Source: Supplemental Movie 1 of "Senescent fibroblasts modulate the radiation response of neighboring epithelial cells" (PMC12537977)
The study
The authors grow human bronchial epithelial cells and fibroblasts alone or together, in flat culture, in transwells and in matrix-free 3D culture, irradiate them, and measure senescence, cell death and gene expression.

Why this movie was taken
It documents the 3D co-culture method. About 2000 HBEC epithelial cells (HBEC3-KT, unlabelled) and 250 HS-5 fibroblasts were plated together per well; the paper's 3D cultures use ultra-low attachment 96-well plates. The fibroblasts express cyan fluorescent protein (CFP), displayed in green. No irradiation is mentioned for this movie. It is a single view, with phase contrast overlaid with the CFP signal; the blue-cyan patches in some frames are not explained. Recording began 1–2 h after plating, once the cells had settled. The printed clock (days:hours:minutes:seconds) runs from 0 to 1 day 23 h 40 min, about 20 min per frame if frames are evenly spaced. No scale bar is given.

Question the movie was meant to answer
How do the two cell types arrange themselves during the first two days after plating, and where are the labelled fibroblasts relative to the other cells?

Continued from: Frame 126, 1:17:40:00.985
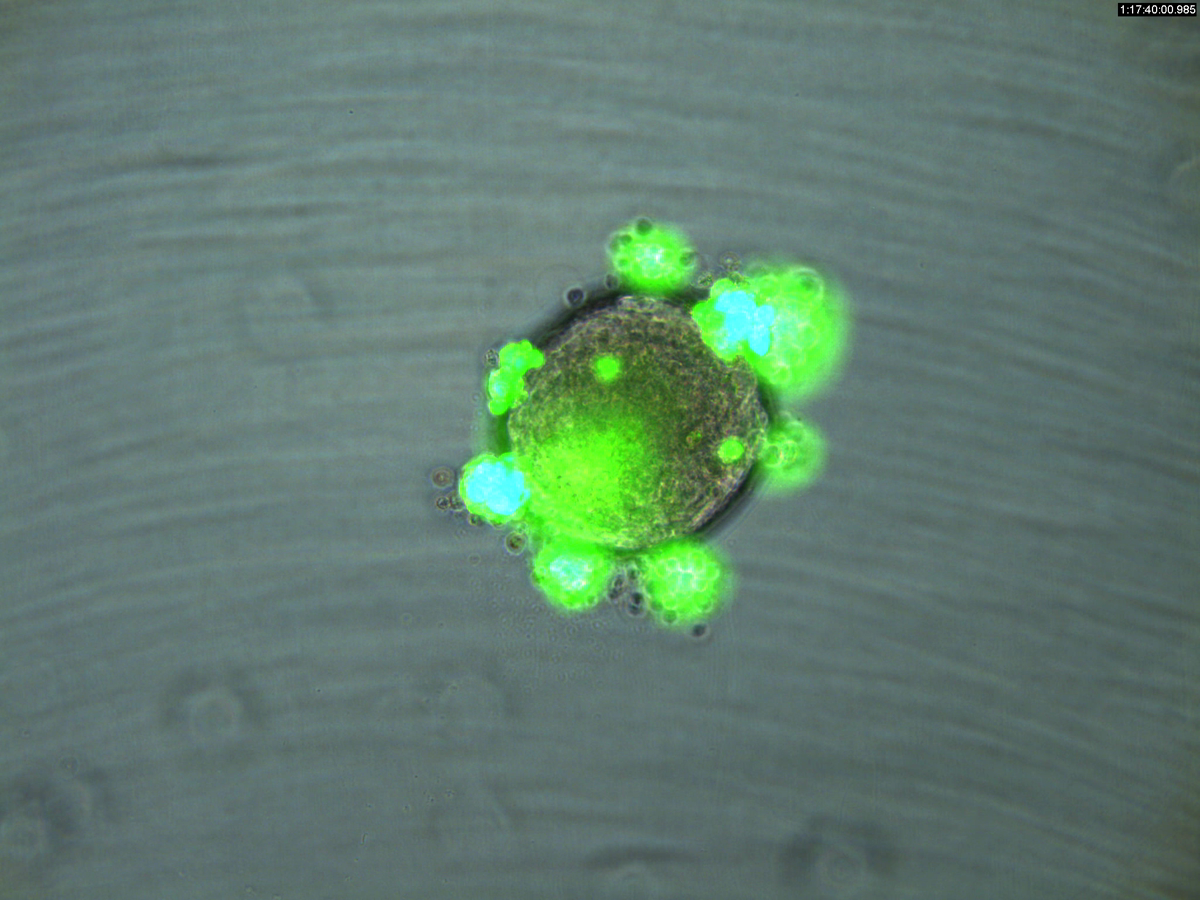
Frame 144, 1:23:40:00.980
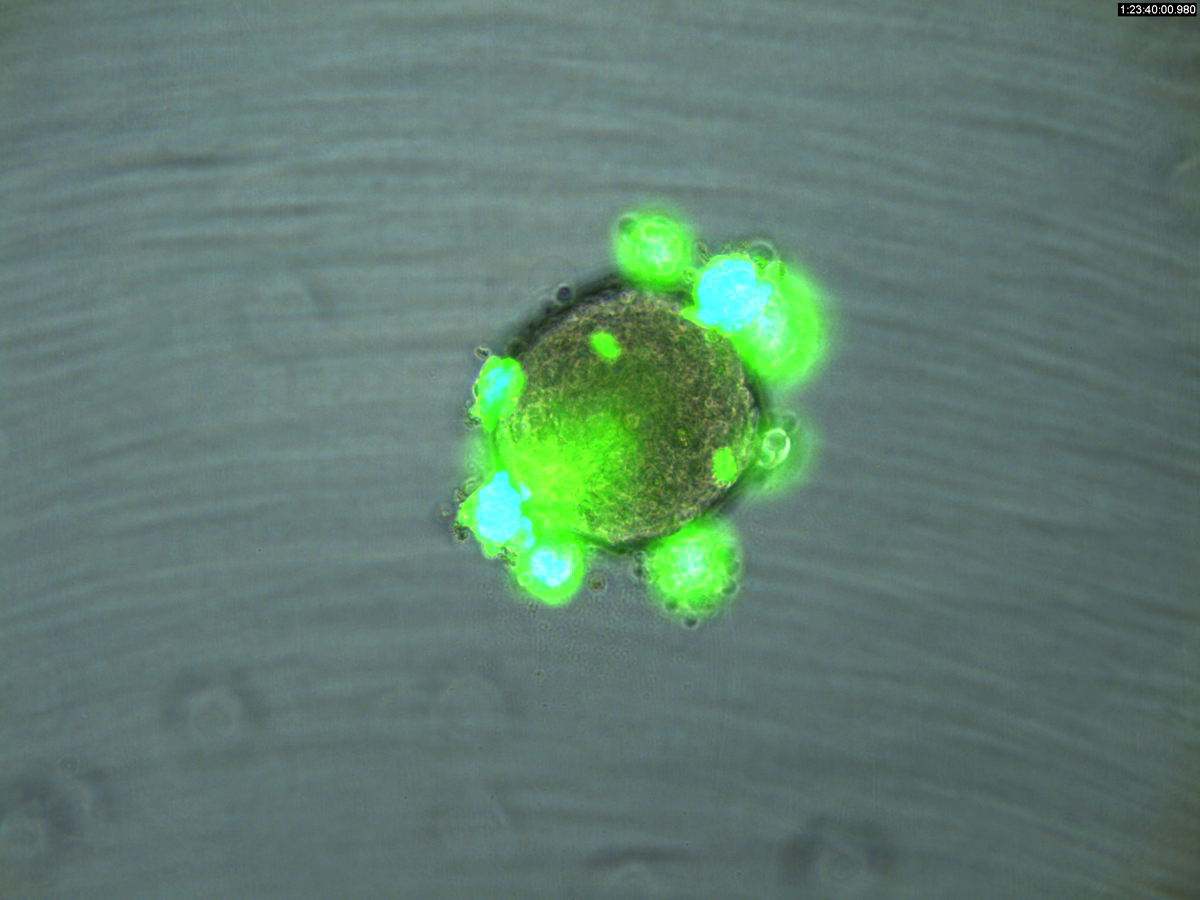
The spheroid ends the recording as an epithelial core of nearly constant size carrying seven fibroblast knobs, which are enlarging and still changing contacts. The bottom knob's CFP area rises by a tenth or more and the brightest CFP in the upper-right knob spreads by about half. Proliferation, CFP build-up or cells joining could cause this; turning toward focus may contribute.

The left knob turns counterclockwise by 10–15°, mostly within two hours, and at first the epithelium and both CFP spots turn the same way. After about 44 h the core and spots swing back clockwise while the left knob stays put, so it shifts relative to the core, by crawling or tilt. It then develops ragged projections and draws up to the lower-left knob, which moves away from the bottom knob, so their earlier approach was not a lasting merger. Fibroblast adhesion could bring the new pair together, though overlap remains possible. The upper-left knob repeatedly stretches and rounds, then points a tapered end toward the left knob, suggesting active remodelling.

Over two days, scattered fibroblasts have become mainly separate surface clusters rather than a core or continuous shell. Beading fits weak fibroblast–epithelium adhesion, but does not rank the two tissues' cohesion. Complete exclusion remains unproven.

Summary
Without a surface to grip, the epithelial cells and fibroblasts build a tissue by holding on to one another. At the start they form a loose raft, mostly one cell deep, with CFP-marked fibroblasts scattered throughout. From about 40 min the raft draws inward and opens gaps. Proportionally, contraction is fastest between 2 h 20 min and 3 h 40 min, and by 5 h the cells form a notched, multilayered mass with about a fifth of the original footprint. This fits new adhesions coupled to actomyosin tension, although the movie labels neither. Between 5 and 11 h the mass rounds up, and by 17 h the epithelium is a smooth, dense core, its footprint less than a tenth of the original raft. Meanwhile the fibroblasts pass through transient central bands, then collect at the rim and bead into knobs. From about 21 h the core's diameter changes little, rising by perhaps 4–9%, as it carries about seven knobs. These rock back and forth with it, shift locally and change contacts until 47 h 40 min. Later the knobs also enlarge: the CFP area of the bottom one nearly doubles after about 30 h.

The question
The movie answers this partly: clearly for overall arrangement, less so for depth. The two cell types begin mixed (0 h) and compact together while still intermingled (5 h). They then separate into an epithelial core with fibroblast clusters on its outside (11–17 h). The frames at 27 h 20 min, 36 h and 47 h 40 min show the lasting layout: about seven discrete knobs, rather than a fibroblast core or continuous shell. CFP spots and haze over the epithelium persist in all three, and a single projected view cannot say whether those fibroblasts lie inside, above or below it. One spheroid also cannot show how reproducible the pattern is, although the paper's second movie, starting 48 h after plating, also shows fibroblast knobs outside an epithelial core.

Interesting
Compaction precedes sorting: most shrinkage occurs by 5 h, while fibroblasts remain mixed, and rim knobs follow over the next 12 h. Fibroblasts may be squeezed out as epithelial junctions mature. The order is clear; the mechanism is a guess. Blocking E-cadherin, N-cadherin or myosin II during confocal or light-sheet imaging would test it.

The fibroblasts bead into separate knobs that rarely merge here, rather than spreading over the core. This suggests weak attachment to epithelium, but which tissue is more cohesive is unknown: cancer-associated fibroblasts with higher surface tension often go to the core or stay mixed instead (PMC13684131). Separation may also be temporary, since two neighbouring knobs fuse in the second movie. The late enlargement could be proliferation or CFP build-up. Counting labelled nuclei, varying fibroblast number and measuring adhesion between cell pairs would help.

The knobs swing in both directions, and in most steps the epithelial texture turns with them by a similar angle. They therefore mostly ride on a rocking spheroid, with tilt and local crawling added; whether cells drive it is uncertain. Tracking labelled epithelial nuclei in 3D, beside inert beads and myosin- or Rac-inhibited spheroids, would separate cell traction from fluid motion.

